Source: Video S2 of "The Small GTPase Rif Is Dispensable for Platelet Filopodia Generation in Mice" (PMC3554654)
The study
The authors made a constitutive RhoF knockout mouse and compared its platelets with those of wild-type littermates, to test whether Rif has a role in platelet shape change, including filopodia, and in other platelet functions.

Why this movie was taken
It is the knockout half of a pair (Video S1 is wild-type). Washed RhoF−/− platelets were added to a well of a plastic multichamber slide coated with cross-linked collagen-related peptide (CRP), an agonist of the collagen receptor GPVI, in Tyrode's-HEPES buffer at 37°C, without flow, at a final 3×10^7 cells/ml. Single panel, live differential interference contrast (DIC); no fluorescent marker, so grey levels show optical relief only. Images were collected at 1 frame/s for 20 min; the file has 600 frames. No clock or scale bar is printed in the frames shown.

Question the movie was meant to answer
How do platelets lacking Rif behave on a CRP-coated surface over time, and what shapes do they take?

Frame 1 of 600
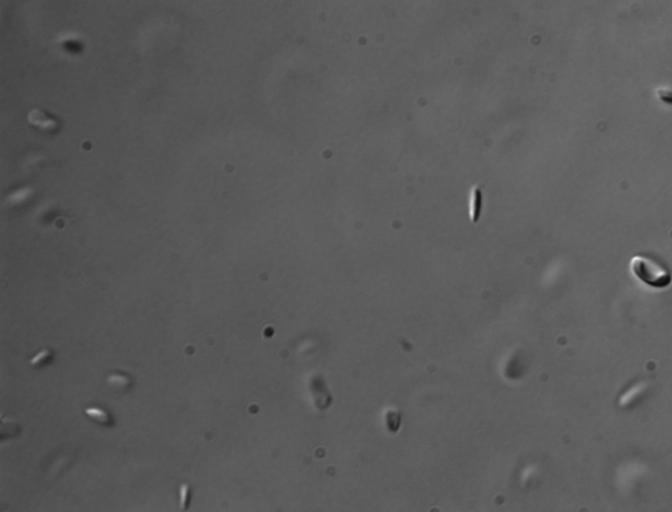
These mouse platelets are still resting, or very nearly so, and are just reaching a surface that will tell them to activate. A platelet is a small anucleate disc, held flat by a marginal coil of microtubules and a spectrin-actin membrane skeleton. CRP on the plastic clusters GPVI; in wild-type platelets this signals through the FcR γ-chain, Syk and PLCγ2 to raise calcium, release granules and activate integrins. Actin is then rebuilt, so the disc rounds up, extends filopodia and fills in with lamellipodia as it spreads.

Rif drives filopodia in other cell types, probably through formins such as mDia, so these RhoF−/− platelets test whether that route is needed here, or whether Cdc42, Rac and other actin regulators suffice.

At this point the cells are smooth ovals or thin rods, as expected of discs seen face-on, tilted or edge-on, and none shows a resolvable filopodium or spread skirt. Many are blurred, so they lie above the focal plane and are still settling without flow; one frame cannot say which of the sharper ones have attached. The larger, strongly contrasted dished cell, and perhaps the long edge-on rod, could be contaminating red cells. Most of the CRP surface is unoccupied.

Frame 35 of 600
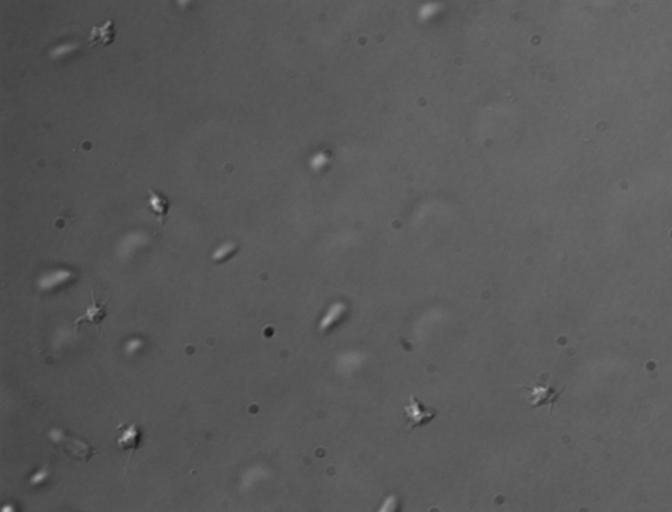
The RhoF−/− platelets are now activating on CRP and extending filopodia, so Rif is not essential for making these protrusions. None of the sharper cells from the start is still in the same place, so they had not attached firmly. One oval at upper left drifts and flips for about ten file frames, then stops, turns knobbly and sprouts short points. Later arrivals do the same, and six stationary cells now bear spikes. In one on the left, short projections appear first, then long, thin processes around a compact body. Some of that length could be retraction fibres left as the body contracts.

Neighbours still drifting above the surface stay smooth, which suggests that activation depends on contact, as expected for GPVI clustering by immobilised CRP rather than by soluble agonists alone. Calcium-driven severing of the resting cytoskeleton and new actin assembly probably underlie the change. Cdc42 may be driving it: mouse platelets lacking Cdc42 form few filopodia on CRP [PMC3138762]. Filopodial number and speed need the wild-type comparison. No broad lamellipodia are evident yet.

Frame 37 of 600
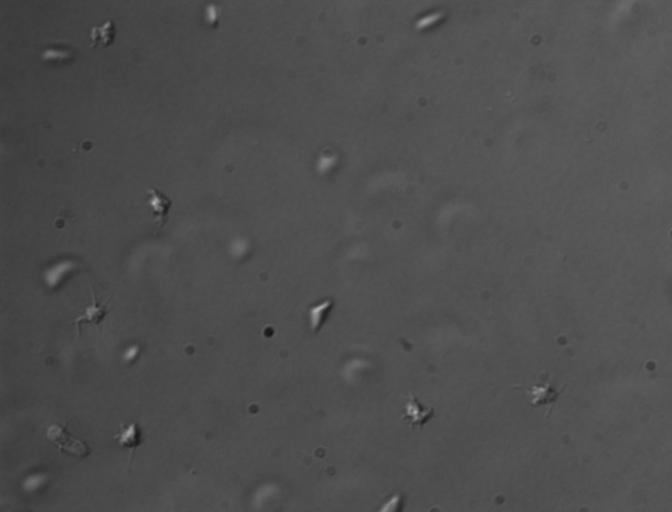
Contact is holding the activated RhoF−/− platelets in place while their unattached neighbours keep tumbling. All six spiky cells stay put with nearly the same set of processes over these few seconds, so the filopodia are stable enough to persist, probably as bundled actin. One thin process on the left-hand star looks somewhat longer at the end; it may be growing, or its faint tip may be swinging into focus.

The clearest change is in a seventh, elongated cell at lower left. One end was a blurred knob above the focal plane. That end now lies in focus, continuous with a flat, low-relief body that bears a few fine projections. Most likely a partly attached platelet has brought its raised end down onto CRP, adding GPVI contacts; a second platelet landing against the first would look similar. Its thin profile may be only a disc lying flat, as no advancing lamellipodial edge is visible.

The smooth cells rock, turn and drift in and out of focus. The central one goes from a rod to a wedge while hardly leaving its spot, so it may be a disc swinging about a first contact; tumbling alone would look the same at this stage, and it bears no spikes.

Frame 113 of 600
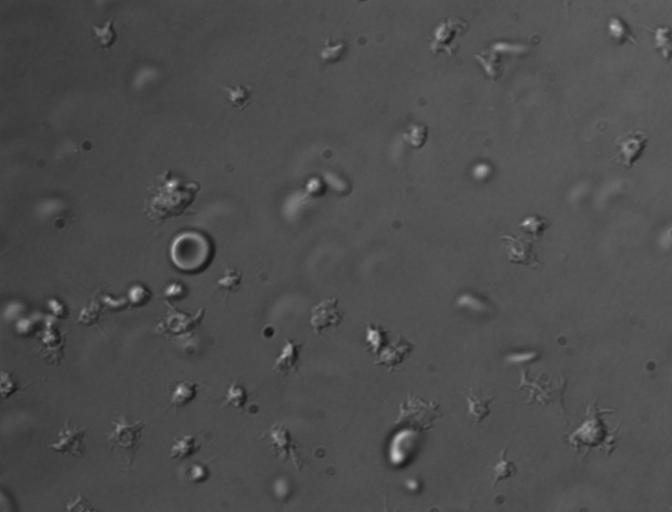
The RhoF−/− platelets are now attaching in large numbers, and those attached longest are flattening, so loss of Rif blocks neither filopodia nor the start of spreading. The central wedge stops turning and becomes spiky in place within about eight file frames, so it was a platelet making its first firm contact. The elongated lower-left cell shortens into a compact, spiky body about as quickly.

At lower right, two early spiky cells lose their raised bodies and become thin, with filopodia radiating around them. Membrane probably fills in between the spikes through Rac- and Arp2/3-driven actin, though smooth, continuous lamellipodia are not evident. A nearby newcomer goes from a round body to a domed, spiky one within a few dozen file frames, whereas the upper-left platelet stays compact, so responses vary.

Platelets also settle against attached ones, enlarging the left-hand clusters; released ADP, thromboxane and activated αIIbβ3 may help, but chance landing is possible. A biconcave contaminating red cell stays smooth on the same surface.

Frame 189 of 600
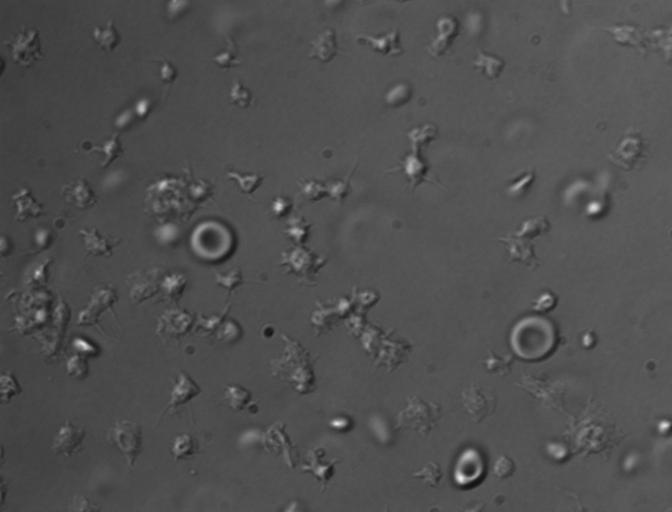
The RhoF−/− platelets are now moving from spikes toward spreading, so without Rif they can still fill in between their filopodia. A newcomer left of centre lands as a domed body, becomes spiky, then flattens around a raised centre, all within about 60 file frames. At lower right, the large domed cell sinks into a thin, wide body with radiating processes, and a smaller star-shaped neighbour becomes rounder and flatter. Probably Rac- and Arp2/3-driven actin is pushing membrane out between the spikes, though the margins mostly remain ragged. The upper-left platelet is still compact, so the response stays uneven.

Platelets are also joining one another. Several round bodies arrive in succession beside the central pair, turn spiky and bridge it to a formerly separate neighbour. Repeated capture there makes αIIbβ3–fibrinogen bridging, aided by released ADP and thromboxane, more likely, but crowding alone could contribute. Below the left-hand red cell, a small platelet extends one thin process to about three-quarters of a red-cell diameter, and by the end a strand joins it to platelets that have settled below. A filopodium can therefore become a physical link between cells. The contaminating red cells shift or roll and stay smooth, as expected of cells lacking GPVI.

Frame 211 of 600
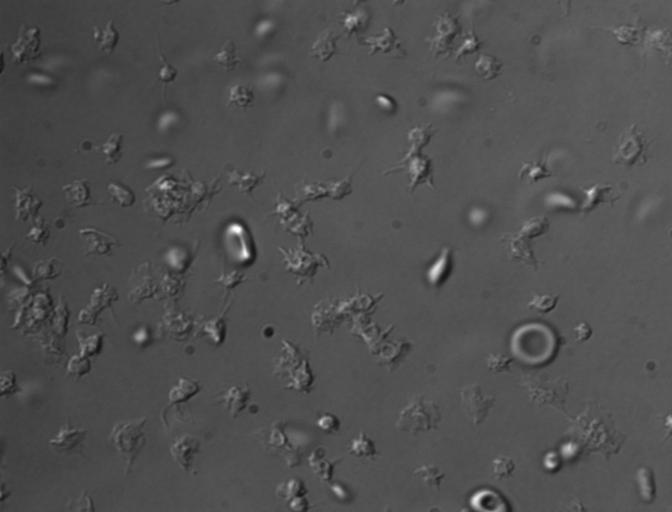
RhoF−/− platelets are still being recruited, and they convert from smooth to spiky very soon after settling. Below centre, a smooth rod drifts into focus, becomes a compact body and bears spikes within about seven file frames; two on the right do much the same, and two small domed cells beside the large red cell also become spiky. GPVI clustering by CRP probably still triggers this, with a calcium rise and fast actin assembly that do not need Rif.

Older cells diverge. The large lower-right platelet loses more of its central relief as it spreads, whereas the star-shaped one left of centre loses its raised dome but stays ragged and spiky. In the group on the left, a spread platelet shows a thin, rounded sheet whose edge rises into a bright ridge for about three file frames and then vanishes, probably a ruffle of lamellipodial actin. A smooth platelet joins a lower-left cell and becomes spiky. The strand below the left-hand red cell persists, and the platelet at its lower end becomes a compact wedge, possibly through myosin-driven contraction. In the open centre-right area, a smooth, high-contrast teardrop-shaped cell has drifted in near the surface; it could be a platelet or a misshapen red cell.

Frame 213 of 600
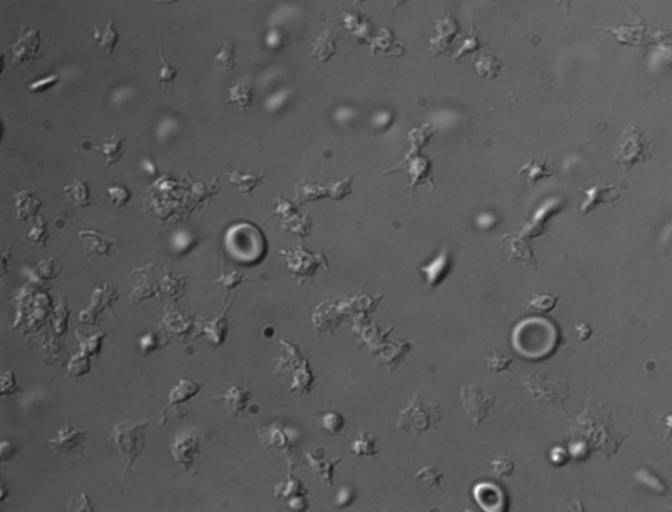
The newest RhoF−/− arrivals are starting to change shape, within only two file frames. Left of centre, a smooth oval platelet shortens into a compact, knobbly body, consistent with collapse of the resting disc as its marginal microtubule coil and membrane skeleton are remodelled. So the first steps of shape change also proceed quickly without Rif, although some of the shortening could be tilt.

Near the top, an arriving platelet settles between two spiky ones and narrows the gap; on the right, another drifts over an attached pair, where overlap does not yet prove adhesion. Established spiky cells barely change, so spreading is much slower than this initial response.

The teardrop-shaped cell in the open centre-right area first narrows at its tapered end, then shows an angular outline with a short point on its side. Its surface stays smooth and its relief strong, so this is better explained by a rigid, pointed cell rolling, probably a misshapen red cell, than by a first filopodium. The left-hand red cell turns from edge-on to face-on, revealing its biconcave shape without activating.

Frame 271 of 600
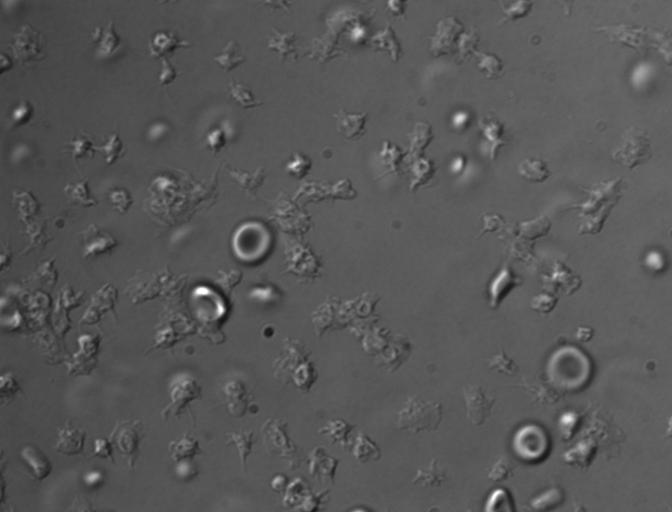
The RhoF−/− platelets are now spreading and clustering together, as newcomers repeat the smooth-to-spiky sequence without Rif. Above the large red cell at right, a raised, smooth body becomes crumpled and spiky within about 10 file frames, joins a spiky neighbour, then loses relief over the next 30. Fast protrusion followed by slower flattening suggests that actin bundles form first, with branched actin probably filling the gaps later.

A star-shaped platelet on the right becomes a rounded, flatter body, its long spikes shortened or absorbed into the spreading edge. In the lower centre-left, a spiky platelet and the lobe beside it round into two small, smooth-edged bodies that keep only a few fine filopodia, so a lamellipodial margin can form without Rif. At lower right, two round bodies settle at the margin of the thinly spread platelet and become spiky there, perhaps helped by αIIbβ3 and released ADP. Other arrivals join the centre-right pair. The largest red cell drifts past, smooth and unattached. The angular teardrop-shaped cell also drifts on, rolling but keeping the same smooth, pointed form, as expected of a misshapen red cell rather than an activating platelet.

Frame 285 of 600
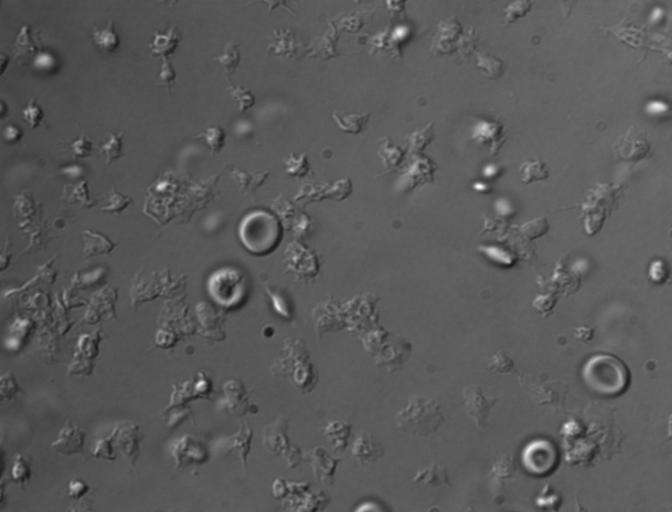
Recruitment and shape change continue together in the RhoF−/− platelets, with newly captured cells passing quickly from domes to spikes. The domed platelet above centre, beside a long-attached group, bears short filopodia all round its body by the end, and another near the left edge does much the same. At lower left, a smooth round platelet drifts onto a spread one, stays there and becomes compact and knobbly, probably through contact with CRP, its neighbour or both.

Older cells mainly lower and broaden. Two star-shaped cells at lower right lose much of their spikiness, consistent with membrane filling in between filopodia without Rif. Further left, a smooth rod slides off an attached platelet, exposing a flat, triangular sheet, so overlap there was not firm adhesion.

In the left cluster, a long strand appears within about three file frames. Stretching or reorientation of an attached cell seems likelier than new filopodial growth. The angular teardrop cell turns into a spindle and shifts again, confirming that it is not anchored.

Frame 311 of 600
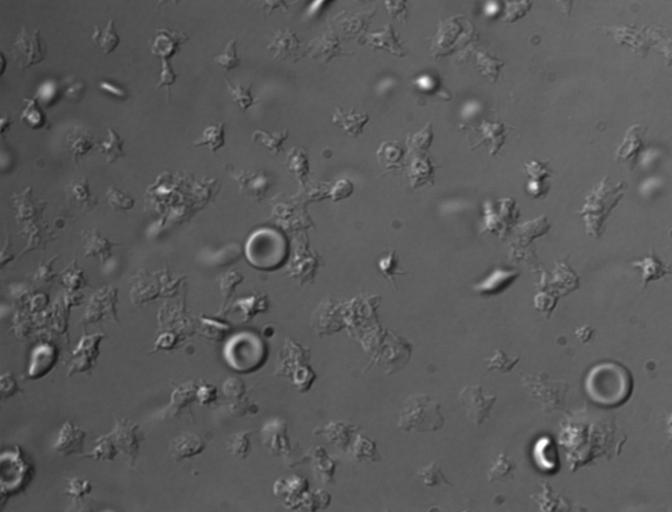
The RhoF−/− platelets continue the same sequence without Rif: rapid protrusion on capture, then slower flattening. Beside the left cluster, a smooth oval becomes star-shaped within about nine file frames, then loses height but keeps its spikes; a dome near the right edge becomes stellate just as quickly. In the open centre, an out-of-focus body settles and bears long, thin filopodia within about four file frames, though it may have begun activating before contact. The domed cells at lower right sink into a broader, ragged mass, probably as branched actin fills in between filopodia.

Spreading is not uniform. A triangular sheet at left and a crescent-shaped cell above centre become rounder and spikier, suggesting that edge retraction and protrusion coexist. The left cluster's long strand disappears, fitting a transiently stretched cell better than a stable filopodium. By contrast, the strand below the left-hand red cell is still there when that cell moves aside, with a smooth oval body lying at its lower end.

The spindle-shaped cell at centre-right still rocks without spiking or spreading, making a misshapen red cell more likely. The scalloped ring entering at lower left is probably also a red cell, crenated or overlying spiky platelets, and not an activated platelet.

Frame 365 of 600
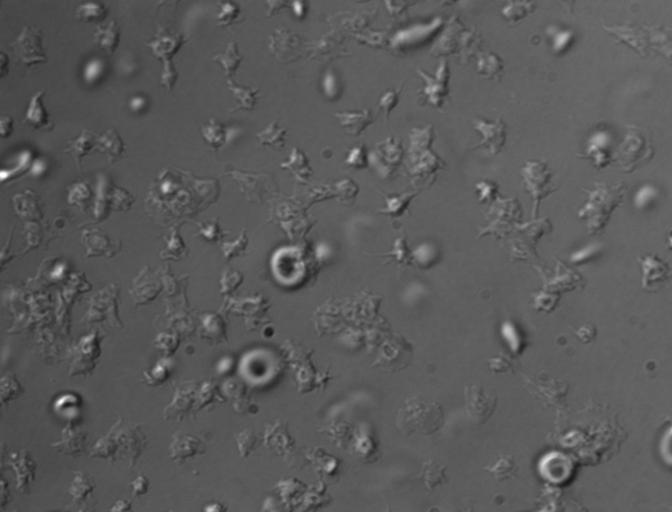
Some RhoF−/− platelets are now progressing from spiky bodies to rounded sheets, so late spreading can also proceed without Rif. On the right, a ragged platelet becomes a flat disc around a raised centre, the "fried-egg" form of spread platelets; the small disc in the lower centre-left has the same form, one at lower right rounds out, and part of the upper-left cluster's margin becomes smoother. This is the clearest sign so far of lamellipodia, probably Rac- and Arp2/3-driven actin filling between filopodia. Many neighbours remain ragged, so spreading is uneven.

Platelets also bridge gaps. At right, a star-shaped cell puts out a straight process that reaches the group below within about ten file frames and then stays as a stalk, so a filopodium-like extension can become a lasting link.

Recruitment continues. Below the upper-left cluster, a domed platelet lands and bears spikes within about nine file frames, still holding them some 35 later; two more nearby follow. A rod beside the red cell left of centre tips face-on, then becomes a rounded, bumpy body, so it was probably an edge-on platelet binding by its face. In the open centre, a dome stays smooth for longer before spiking, perhaps because contact was delayed. The long-spiked cell below it shifts slightly, so its anchorage is incomplete.

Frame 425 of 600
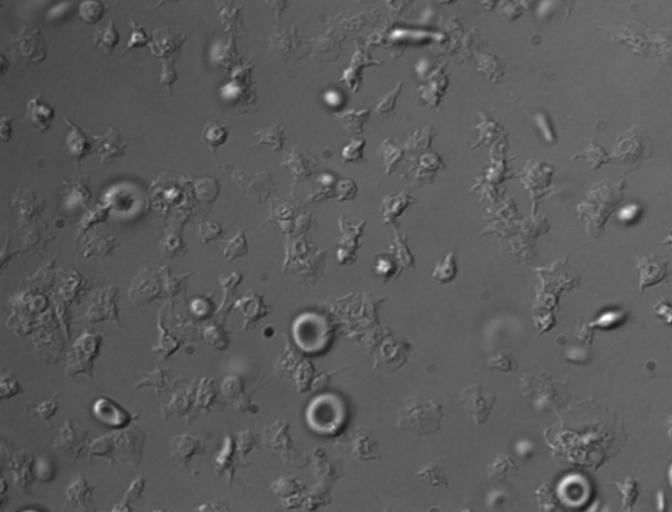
RhoF−/− platelets are now linking into chains and strands while new arrivals still activate, so Rif is not needed for this longer-range joining either. At right, rod-like platelets drift in beside a star-shaped cell, and late in the interval a spiky column connects it to the group below, beside the straight stalk that already links two cells there. αIIbβ3–fibrinogen bridging probably helps, though crowding on CRP could also bring cells together.

Left of centre, the long-standing strand between a small platelet and the rounded body below thickens into a broad stalk. It has outlasted the left cluster's transient strand many times over, which suggests an adhesive tether, perhaps loaded by myosin tension and filled by more membrane and actin. Beside it, an elongated, ragged platelet folds up one long edge as a bright ridge, draws it in, and becomes a rounded body with a raised ring, probably an edge retracting and respreading.

At upper left, a smooth platelet with one long, fine process arrives by an attached pair late in the interval and flips between edge-on and face-on views, so it is not yet firmly attached. Older responses remain mixed: the smooth-edged disc in the upper-left cluster persists, and the long-spiked central cell flattens into a narrow wedge. Red cells and the unanchored spindle keep moving without spreading.

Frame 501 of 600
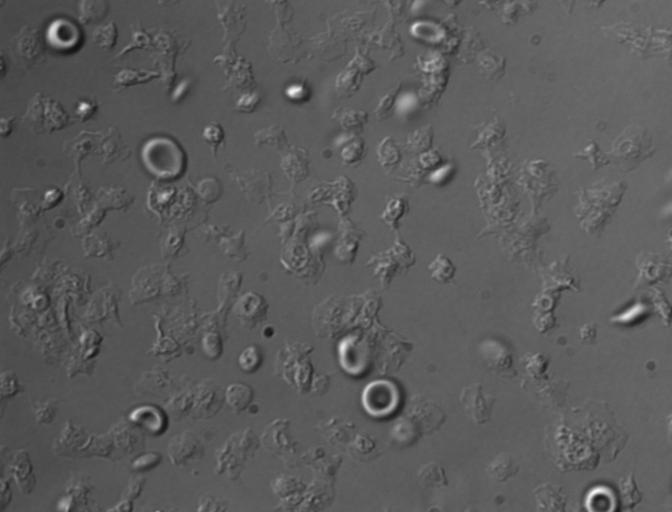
The RhoF−/− platelets are now mostly converting spikes into spread area, so late spreading also proceeds without Rif. In the lower centre-left, the small smooth-edged disc takes in the knob beside it and widens into a larger, even-edged sheet within about 50 file frames. A thin strand between the knob and the neighbouring cluster thickens, then is gone as the sheet rounds out; it may have retracted, detached or been absorbed. Left of centre, the end of a ragged column becomes a rounded sheet, part of whose margin stands up as a bright ridge, and the cluster above the two red cells gains smoother, lobed margins. Rac- and Arp2/3-driven lamellipodia probably fill these edges.

The chain at right flattens but stays joined, so its contacts survive spreading. The stalk left of centre also persists, while the smooth body at its end keeps switching between edge-on and face-on, as if tethered but not firmly attached to CRP.

Recruitment continues: at centre, a domed arrival becomes a flat star beside the wedge-shaped cell. The smaller platelet to its right, tapered at first, becomes compact and knobbly without spreading, so responses remain uneven.

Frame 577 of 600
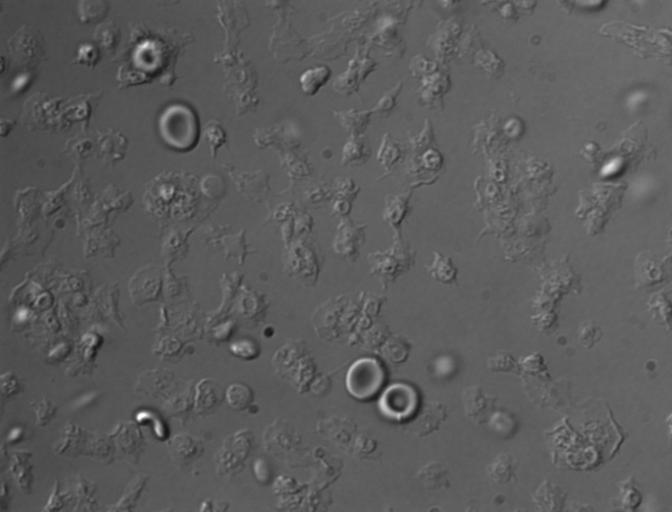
The RhoF−/− platelets now mostly consolidate their contacts and spread area, and single cells reach different endpoints without Rif. Left of centre, part of a ragged pair becomes a rounded, smooth-edged sheet, whereas a neighbour flattens into a thin star that keeps its long, straight spikes. Lamellipodia therefore do not always fill the gaps between filopodia, perhaps because Rac-driven actin assembly or contact with CRP varies from cell to cell. The large spread group at lower right becomes angular with a sharp, raised margin, probably an edge folding or pulling back under myosin tension.

Recruitment is selective. One smooth body tumbles across the cluster above the paired red cells for about 30 file frames, then drifts away still smooth, so lying on activated platelets is not enough for capture. A smaller body at the cluster's edge stays and loses height. The central stalk still links its two cells as the lower one flattens. By contrast, the smooth body on the left-hand stalk keeps tilting, and a rounded, knobbly cell beside it tips edge-on without leaving, so both are only loosely held. The compact platelet at centre-right becomes more angular with short points, a late and limited response.

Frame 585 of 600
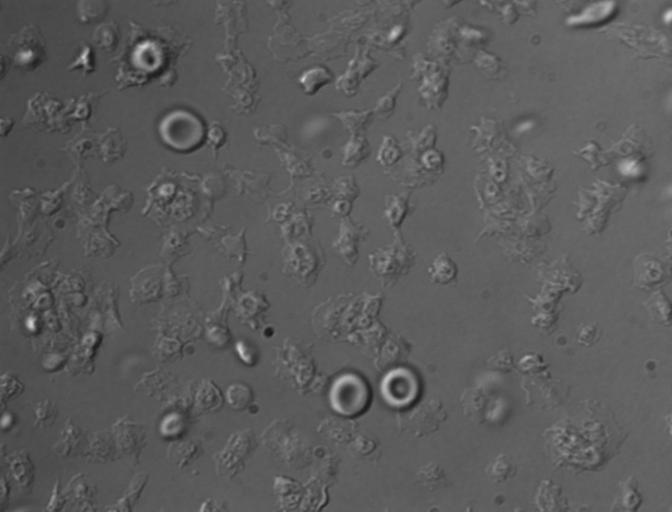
New RhoF−/− platelets are still activating, while older ones keep remodelling their edges rather than settling into a fixed shape. At right, a smooth, rounded body beside the bright, raised cell becomes pointed and spiky within about eight file frames, so late arrivals still make protrusions without Rif. At upper left, a compact platelet becomes a small, pointed triangle, through new protrusion, contraction or tipping.

In the large lower-right group, the raised margin moves inward by about a quarter of a red-cell diameter over some five file frames and then fades, leaving fine fibres outside it. The edge is therefore retracting, probably as actin turns over or myosin pulls, and the fibres are probably adhesions left behind. The compact platelet at centre-right loses its points and becomes rounded and knobbly, so they did not lead to spreading.

A round body beside the cluster above the red cells flattens into its ragged margin. The left-hand stalked body flips from edge-on to face-on, and its neighbour does the reverse, yet both stay near the same spots, consistent with tethering by a small contact. The paired red cells separate and stay smooth.

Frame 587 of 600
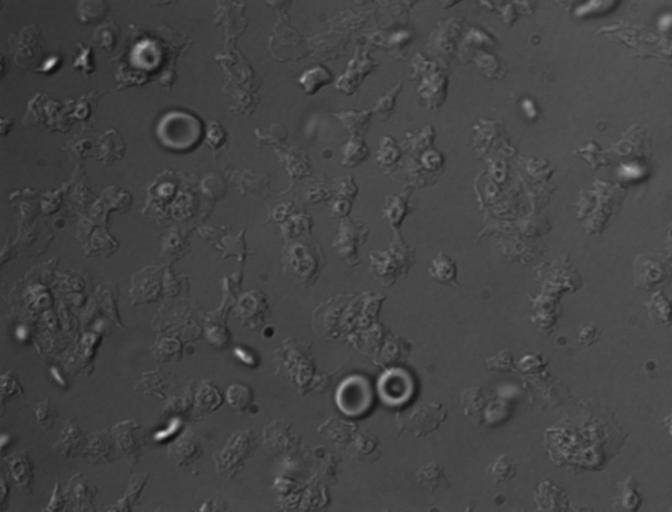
The attached RhoF−/− platelets hold their shapes and contacts over these two file frames, while loosely held or free cells around them keep turning. The spread sheets, the thin star with straight spikes and both stalked pairs are essentially unchanged, so their adhesions and actin remodel more slowly than this.

The moving cells stay smooth. At lower left, a dished body tips through a short rod to a bent, edge-on profile; its strong relief and bent profile fit a small red cell turning over. Below the left cluster, a blurred round body turns into a thin rod, and near the upper-left triangle another shifts sideways as it tips. Such rapid changes without spikes fit tumbling of discoid cells, not shape change driven by actin, and suggest that these late platelets still lack firm GPVI contact.

Supply from above continues: a blurred body appears over the bottom-centre group, and another sharpens over a spread cell at lower right, though neither has demonstrably attached. The two red cells drift back together without spreading, so their pairing is probably chance contact, not adhesion.

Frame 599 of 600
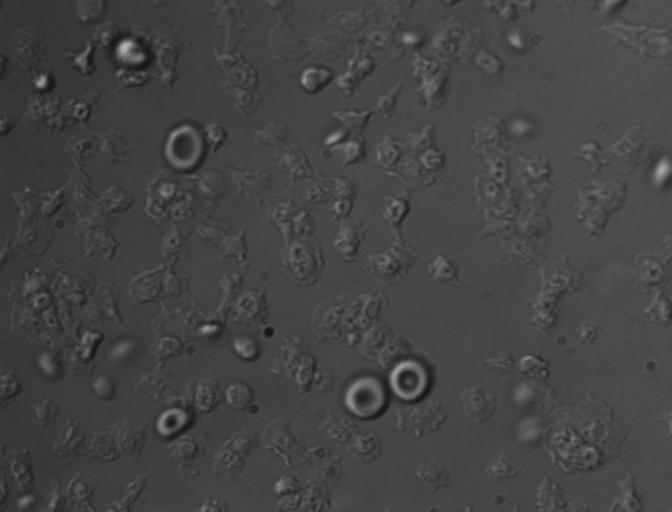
The RhoF−/− platelets end the movie as a mixed population, with most attached cells holding their shape while a few still remodel. Below centre, a ragged platelet gains a rounder, fan-like margin with a thin curved ridge over about four file frames, probably as lamellipodial actin fills in and part of the edge folds. The thin star keeps its straight spikes. The lower-right group regains a wide, low, lobed skirt where its edge had pulled back, so retraction there is followed by renewed spreading. The compact platelet at centre-right puts out short points and loses them again without spreading, so it is still cycling through small protrusions and retractions.

Beside the linked pair above centre, a smooth body comes into focus, lingers and tips edge-on without spiking, so it is at most loosely captured. The left-hand stalked body and its neighbour swap orientations again near the same spots, supporting tethering. The dished body at lower left turns face-on to show a ring with a central dimple, which marks it as a small red cell, and it stays smooth.

